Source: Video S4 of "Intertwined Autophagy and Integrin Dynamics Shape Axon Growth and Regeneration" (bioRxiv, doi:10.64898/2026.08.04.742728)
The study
The authors culture pieces of dorsal root ganglia from adult mice for three days on laminin and film living sensory axons and their growth cones, before and after cutting, to examine autophagic vesicles, integrin trafficking and any relation between them.

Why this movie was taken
It belongs to the basic description of growth cones, before the injury experiments. The mice carry a tandem RFP/EGFP-LC3B reporter; only RFP is shown here. RFP marks both autophagosomes and autolysosomes, so this view cannot separate them. β1 integrin is labelled live with an Alexa Fluor 647-conjugated anti-CD29 antibody. Two greyscale panels show the same field: LC3-RFP left, β1 integrin (B1-647) right. Spinning disk confocal, 63× objective, 1 frame per second, 0 to 119 s on the printed clock. The scale bar has no printed value; the related figure uses 5 µm.

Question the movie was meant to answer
Where are the LC3 and β1 integrin signals in the growth cone, how does each change over two minutes, and how do they relate in space and time?

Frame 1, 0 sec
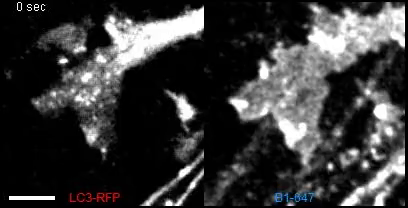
An adult sensory axon ends here in a growth cone, a broad, flattened terminal that grips laminin through β1-containing integrins, which link the substrate to actin. In other growth cones, microtubules bring organelles into the central domain while actin drives protrusion at the periphery, and integrins cycle between surface and endosomes. Autophagosomes in other neurons are largely made in distal axons, engulf cytoplasm and mature as they travel toward the cell body (PMC9768381). The movie asks whether these two systems share places or movements.

At this moment the growth cone is spread into two main lobes. LC3 is most intense in the axon shaft, where thickness and soluble LC3 probably contribute, and fades into the cone, where discrete puncta cluster centrally with a few nearer the edges. These may be autophagosomes or autolysosomes. β1 integrin covers the whole cone, consistent with a membrane pool, and is concentrated in patches at the lobe margins and at the neck. The marginal patches could be adhesions, ruffled or folded membrane, or antibody-clustered integrin.

The two patterns therefore differ, with two close approaches: an LC3 focus near the tip of the second lobe lies against a large β1 patch, and a bright LC3 spot sits just beyond the first lobe's margin, about 1 µm from a β1 spot on that edge (if the bar is 5 µm). A single frame cannot tell shared structure from mere proximity.

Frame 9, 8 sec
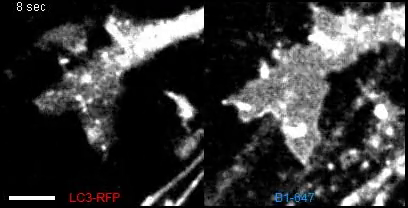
The growth cone is remodelling its edge within seconds while its overall position barely changes. One lobe extends a thin β1-positive point, probably by actin polymerisation. The other lobe's tip fills out into a smoother triangle, and its large β1 patch loses the part that ran along the margin toward the tip, contracting into a compact bar further back. Such rapid reshaping fits a ruffle or membrane fold being drawn rearward by actin flow better than a mature adhesion, although clustered or internalised integrin remains possible. The patches at the neck and on the opposite margin stay put, so not all β1 accumulations behave alike.

LC3 puncta rearrange separately in the central domain: some persist, while others regroup into a short string pointing into the second lobe, perhaps along microtubules. One-second sampling cannot securely identify each punctum. The LC3 focus beside the reshaping β1 patch stays nearly in place without matching its change of shape, which weakens the case for a single shared structure, though not for contact.

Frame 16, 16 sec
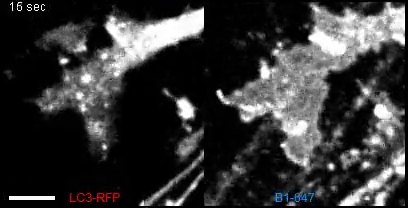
The growth cone probes from one lobe while rebuilding the edge of the other. The first lobe's point lengthens into a thin process that bends sideways and brightens with β1 towards its end. It is probably a filopodium pushed out by actin bundles, and its swing suggests it is not yet firmly attached. β1 there could help test laminin, though this label does not report integrin activation. The second lobe loses its sharp tip from about 10 s and becomes blunt, with a β1-rich rim and a small new corner on one side, fitting local retraction and re-protrusion. Its β1 patch becomes more compact, while the neck patch stays put.

Several central LC3 puncta persist, but the string into the second lobe breaks up. The LC3 focus beside the β1 patch spreads and dims by about 13 s, whereas a punctum nearer the tip remains. That focus is therefore less stable than I suggested; a vesicle leaving the focal plane or changing local thickness could explain it. β1 outlasts it, so their overlap is not a lasting association.

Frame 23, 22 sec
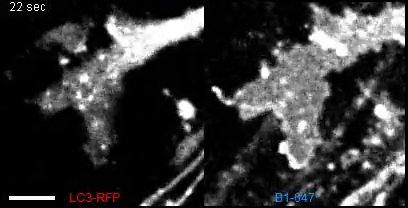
The growth cone is now concentrating β1 integrin at the advancing edge of its second lobe as the older patch behind it shrinks. From about 17 s the rim brightens along one side, and by 20 s the corner swells into a β1-rich knob while the tip edges forward. A folding or thickening membrane would do this within seconds, though lateral integrin clustering could add to it. The older patch narrows from a bar to a small spot without travelling to the rim, so the movie does not show it supplying that integrin. The filopodium keeps lengthening, and the first lobe's marginal patch fades into a thin outline as its edge fills out, again ruffle-like.

LC3 puncta reshuffle centrally, and the one near the second tip stays nearly still, with no matching punctum at the new knob. An LC3 focus is again visible beside the shrinking patch, so I dismissed a lasting association there too firmly; proximity persists, but shared trafficking remains unproven.

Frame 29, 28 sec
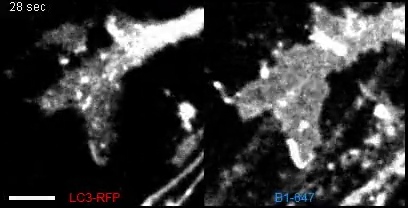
The growth cone is folding back the edge it had just pushed out. The knob on the second lobe draws inward and by 24 s merges with the rim into a thick β1-rich band, while the tip stops advancing. From about 25 s LC3 appears as a thin, smooth line along the same edge. Because this LC3 is a continuous line rather than a punctum, it is probably soluble reporter in a thickened or upfolded margin, with doubled membrane raising β1 there too. This strengthens the ruffle reading and warns that overlap need not mean autophagosomes carrying integrin, though LC3 on edge membranes cannot be excluded.

The β1 spot behind the tip persists as the LC3 focus beside it fades, so that proximity is again temporary. The filopodium stops lengthening and bends. By 27–28 s a faint β1 streak crosses the central domain near clustered LC3 puncta. It may be another membrane fold; shared movement is not evident.

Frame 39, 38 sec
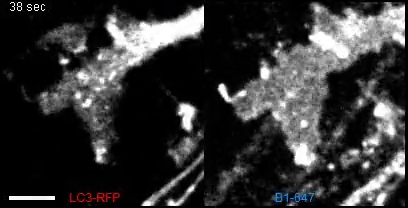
The growth cone is crumpling the folded edge of its second lobe into a compact mass. The β1-rich band widens inward at 30–31 s, then its rear end shortens toward the tip, and by about 35 s it is a blunt clump as that side of the lobe narrows. LC3 follows the same course: its marginal line sweeps inward until, at about 33–34 s, it meets the discrete punctum seen earlier near the tip, and the two form one short, bright cluster. This matched change fits membrane and cytoplasm piling up together in a collapsing ruffle, probably under actomyosin tension, with a vesicle caught beside the fold rather than made by it.

The β1 spot behind the tip rounds up and stays put without a clear LC3 counterpart, so it could be an endosome or a small adhesion, but probably not an LC3-positive vesicle. The filopodium swings more upright while β1 builds into a short bar at its base, perhaps a fold or anchoring site. Faint LC3 runs as a thread along the filopodium itself, which suggests soluble reporter in its thin cytoplasm. Central LC3 puncta still reshuffle locally, without clear export into the axon.

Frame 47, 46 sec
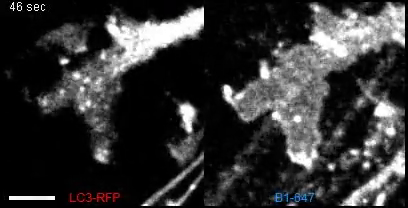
The growth cone is reopening the crumpled tip of its second lobe. The β1-rich clump begins spreading along the edge at about 41 s, and by 46 s it has become a thin rim across a broader, blunter front with a small pointed corner. Renewed actin-driven protrusion probably unfolds the piled-up membrane. LC3 at the tip blurs into one soft patch on one side without following the new rim, so the two signals separate again. A vesicle could still lie within that patch.

The β1 spot behind the tip, still until now, moves rearward and toward the cleft between the lobes by about 1 µm (5 µm bar assumed), mostly at 41–45 s. This start-and-stop movement favours an endosome, or a cluster carried by actin flow, over a fixed adhesion. It still has no clear LC3 partner. A second compact β1 spot brightens at the cleft, while the filopodium keeps swinging upright and the bar at its base shortens.

Central LC3 puncta keep reshuffling locally, with no clear export.

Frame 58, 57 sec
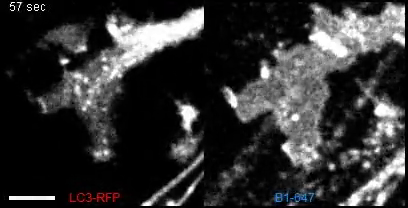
The growth cone is pulling in its probe from the first lobe while the tip of the second keeps ruffling. Between 46 and 52 s, the filopodium and the bar at its base merge into one thick β1-rich band, which by 57 s lies flatter against the lobe's end margin. The probe has probably been folded back by actin flow, with no sign that it found a lasting hold. From about 46 s LC3 gathers into a bright focus just inside the same end of the lobe and is drawn into a short line by 57 s. Its peak sits 1.5 µm or more inside the brightest β1 (5 µm bar assumed), so a doubled edge membrane alone does not explain it; a vesicle, or cytoplasm heaped behind the fold, could.

At the second tip, the β1 rim buckles into loops, then dims except at the corner nearest the cleft, while the soft LC3 patch resolves into two or three foci without copying those loops. One of these emerges close to where the earlier tip punctum lay, so it is probably the same vesicle.

The cleft β1 spot moves inward and breaks into a loose cluster, possibly endosomes or unfolding membrane, close to central LC3 puncta, but crowding makes chance proximity likely. The round β1 spot nearly stops, so its earlier shift was a brief movement rather than steady flow.

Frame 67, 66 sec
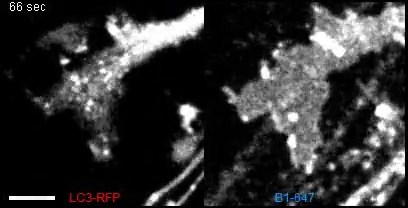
Two compact β1 integrin structures in the second lobe come together, probably by endosomes tethering or fusing. At 59–60 s a second β1 spot appears beside the round one, on its cleft side, probably from the loose cleft cluster. By 62–63 s the pair forms one elongated body, which shortens into a larger, brighter spot by 66 s. This favours endosomes, although clusters merging in the membrane could look similar. LC3 puncta crowd nearby, but none clearly tracks the merger, so LC3 involvement remains unsupported.

The second tip narrows while the cleft-side β1 rim thickens at 58 s, then shortens rearward into a compact bar. LC3 also gathers along that edge into a wedge, again fitting folded membrane and cytoplasm, though a discrete punctum beside it is probably a vesicle. A small β1-rich point remains at the tip.

The first lobe's β1 band thins into a short, bent process by 62 s, so the probe was folded rather than fully withdrawn. The LC3 line behind it does not thin with it but rounds up into a compact focus, which again favours a vesicle over fold thickness. A β1 spot brightens at the lobe's outer corner from about 61 s, roughly 1 µm beyond that focus (5 µm bar assumed), so the two are neighbours rather than one structure. The neck patch still holds.

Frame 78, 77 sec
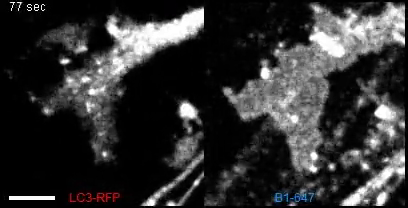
The growth cone is smoothing out the second lobe's cleft-side fold. The β1 bar there stretches at 68 s, shrinks at 70 s and is gone by about 72 s. The LC3 wedge thins with it, supporting membrane and cytoplasm piled up in a ruffle rather than a durable adhesion. One discrete LC3 punctum persists near the tip after the fold clears, so it is probably a vesicle that was partly hidden. β1 shifts to the tip's opposite corner, where two small spots lie near the punctum by 77 s without clearly matching it.

The merged β1 spot stretches again at 70–75 s, then becomes smaller and rounder. This weakens the case for completed fusion: the pair may have been tethered, or an endosome may be changing shape or focus.

The first lobe gives the opposite case. Its β1 corner spot fades after about 68 s, yet the LC3 focus just inside that corner stays bright, and a second LC3 focus rounds up near the base of the stubby process. LC3 that outlasts the β1 fold is probably in vesicles rather than soluble in thickened membrane. Central LC3 puncta cluster and separate locally, still without clear export, and the neck patch persists.

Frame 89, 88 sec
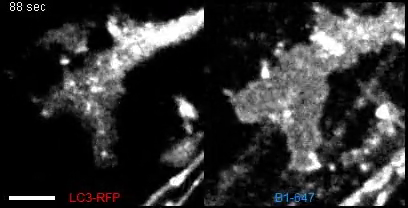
The growth cone moves its compact β1 integrin spot toward the cleft between the lobes while it refolds the second lobe's tip. The spot stays round as it drifts, mostly after 82 s, and by 86–88 s it borders the loose β1 cluster there. If the bar is 5 µm, it covers about 1 µm in 11 s, slow enough for actin flow or a short endosome movement. This renewed drift again argues against a fixed adhesion. Central LC3 puncta lie nearby, but none clearly travels with it.

At the second tip, the lower of the two β1 spots spreads along the front from 79 s, and by 88 s the end flares into a foot with a thick β1 corner, probably fresh protrusion and folding. The nearby LC3 punctum hardly moves or changes shape, supporting a separate vesicle.

The first lobe's process thins as the margin beside it rounds out, while the LC3 focus at its outer corner persists without a matching β1 spot. The neck β1 patch keeps its place and outline.

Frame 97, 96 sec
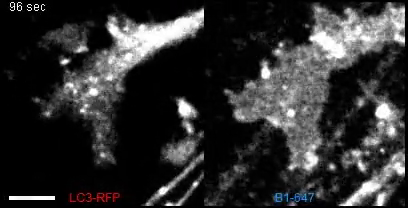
The growth cone collapses the foot it had just spread from the second lobe. Its β1-rich rim stays splayed until about 92 s, then breaks up by 95 s, leaving a round knob on the side away from the cleft at 96 s. Fast crumpling again suggests a ruffle that failed to anchor. The LC3 punctum there stays almost still while β1 folds up beside it, so their closeness probably reflects membrane arriving at a parked vesicle rather than shared transport.

The compact β1 spot reverses, shifting away from the cleft by roughly half a micrometre (5 µm bar assumed) at 89-91 s, then pausing. This weakens the steady actin flow I offered earlier and favours an endosome making short movements. The cluster it left becomes a band along the cleft margin, so part of it was probably folded membrane. Crowded LC3 puncta lie nearby without clear co-movement.

The first lobe's front draws back beside its process, and the neck patch persists.

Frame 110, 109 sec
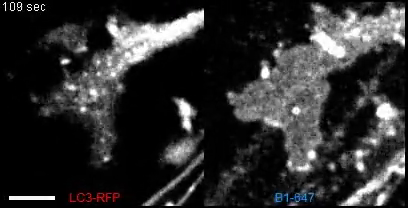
The growth cone dismantles the knob on its second lobe and re-forms an edge there. The β1-rich knob draws out rearward along the side margin at 98 s, then shrinks to a round spot by 105 s, while a thin rim brightens across the front by 109 s. This fits a ruffle flattening and another edge folding up, with the spot being leftover folded membrane, a cluster or an internalised pool.

The LC3 punctum there now creeps about half a micrometre tipward (5 µm bar assumed), mostly around 102–105 s. It lies side by side with the β1 spot at 105 s, centres roughly 0.5–0.8 µm apart, and slightly tipward of it by 109 s. The β1 spot does not follow it, so the movie shows close contact at most.

The compact β1 spot further back shifts another half micrometre from the cleft by about 102 s, then stops, again endosome-like. The LC3 punctum on its cleft side stays behind, arguing against shared transport. The first lobe's process shortens into a blunt knob; the neck patch persists.

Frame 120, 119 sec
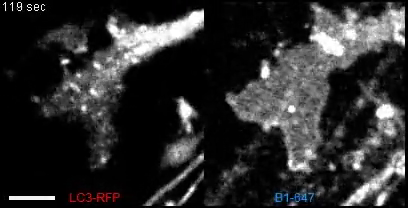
The growth cone ends the movie still rebuilding its edges while staying in place. At the second tip, the β1 rim spreads up the cleft side by 114–116 s, outlining a square front, then contracts towards the corner by 119 s, as in earlier ruffles. The opposite-corner β1 spot frays from about 114 s and dims, so it was probably folded membrane or a loosening cluster rather than a stable endosome. The nearby LC3 punctum remains, just tipward. The first lobe's knob flattens into a broad point.

The compact β1 spot creeps back about a third of a micrometre towards the cleft (5 µm bar assumed), mostly after 112 s. This second reversal favours an endosome over steady flow, though the shift is small. It brings the spot nearer a central LC3 punctum that barely moves: an approach, not shared transport.

Over two minutes, β1 mainly follows membrane remodelling, with the neck patch persisting, while LC3 puncta reshuffle locally. They often come close, but I see no convincing sustained co-movement; brief contacts remain possible.

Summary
The growth cone stays in place and keeps remodelling its edges. Actin-driven protrusion, followed by folding and retraction, probably drives these cycles, which carry β1 integrin with the membrane. The first lobe extends a filopodium by about 24 s, folds it back against its margin by 57 s, and reduces it to a broad point by 119 s. The second lobe's large β1 patch shrinks while a β1-rich rim forms (17-22 s). That rim crumples by 35 s, reopens by 46 s, flares into a foot by 88 s, collapses by 96 s and starts again.

A compact β1 spot behind this tip moves, pauses and reverses, suggesting an endosome. It joins a neighbour at 60-66 s, though later stretching leaves fusion doubtful. The β1 patch at the neck lasts throughout.

LC3 puncta cluster centrally and reshuffle locally, probably as autophagosomes or autolysosomes, without clear export. One punctum near the second tip is visible from the start, is partly hidden in the fold at about 35-55 s, and is then followed to the end within about 1 µm of its starting place, while β1 membrane folds around it. Another LC3 focus forms near the first lobe's outer corner from about 46 s and outlasts the β1 folds there.

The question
Partly answered. LC3 is strongest in the shaft, with puncta mainly in the central domain (0, 57, 119 s). β1 covers the cone, with accumulations at margins and neck. β1 changes mostly with edge shape (22, 57, 88 s); LC3 puncta mostly shift locally. Shared LC3-β1 bands at the second tip (25-35 and 58-72 s) fit folded membrane and cytoplasm. Inside the cone, β1 puncta lie near LC3 puncta no more often than randomly placed points would, so most close pairs need no special explanation; a fifth of β1 puncta sharing LC3 would have stood out. Mobile structures come close without convincing sustained co-movement (102, 119 s). One stationary marginal pair, described below, is an exception to "temporary proximity". Crowding, uncertain registration between panels (about 0.3 µm if the bar is 5 µm), a single focal plane and the saturated shaft leave brief contacts, shared structures and export unresolved. RFP alone cannot show vesicle maturity.

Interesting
1. An LC3 spot and a β1 spot stay close together at the first lobe's outer margin, on the side away from the second lobe, from 0 to 119 s. The β1 spot is on the edge; the LC3 spot lies just outside it, about 1 µm away, so they are neighbours rather than one resolved structure. This could be an anchoring site or small process holding a vesicle, or stuck debris. Persistence is clear; a shared structure is uncertain. Test with registration beads, paxillin, EGFP-LC3 and correlative electron microscopy.

2. The compact β1 spot ends roughly 2 µm closer to the central domain than at 22 s (5 µm bar assumed), despite reversals. This suggests bidirectional endosome transport with a net inward bias. At about 0.9 µm across, though broadened by display saturation, it is within the size range of the endocytic vacuoles seen in other growth cones, which are mostly stationary (PMC3337222). Confidence is moderate, because the 60-66 s encounter blurs identity. Test with Rab5, Rab11, surface-antibody quenching and separate microtubule and actin inhibition.

3. The neck β1 patch outlasts every ruffle at the second tip. It could be an adhesion resisting tension, or a stable fold. Persistence is certain; function is a guess. Its saturated display hides any internal change. Test with TIRF, an active-β1 antibody, and laser ablation to see whether the cone recoils.

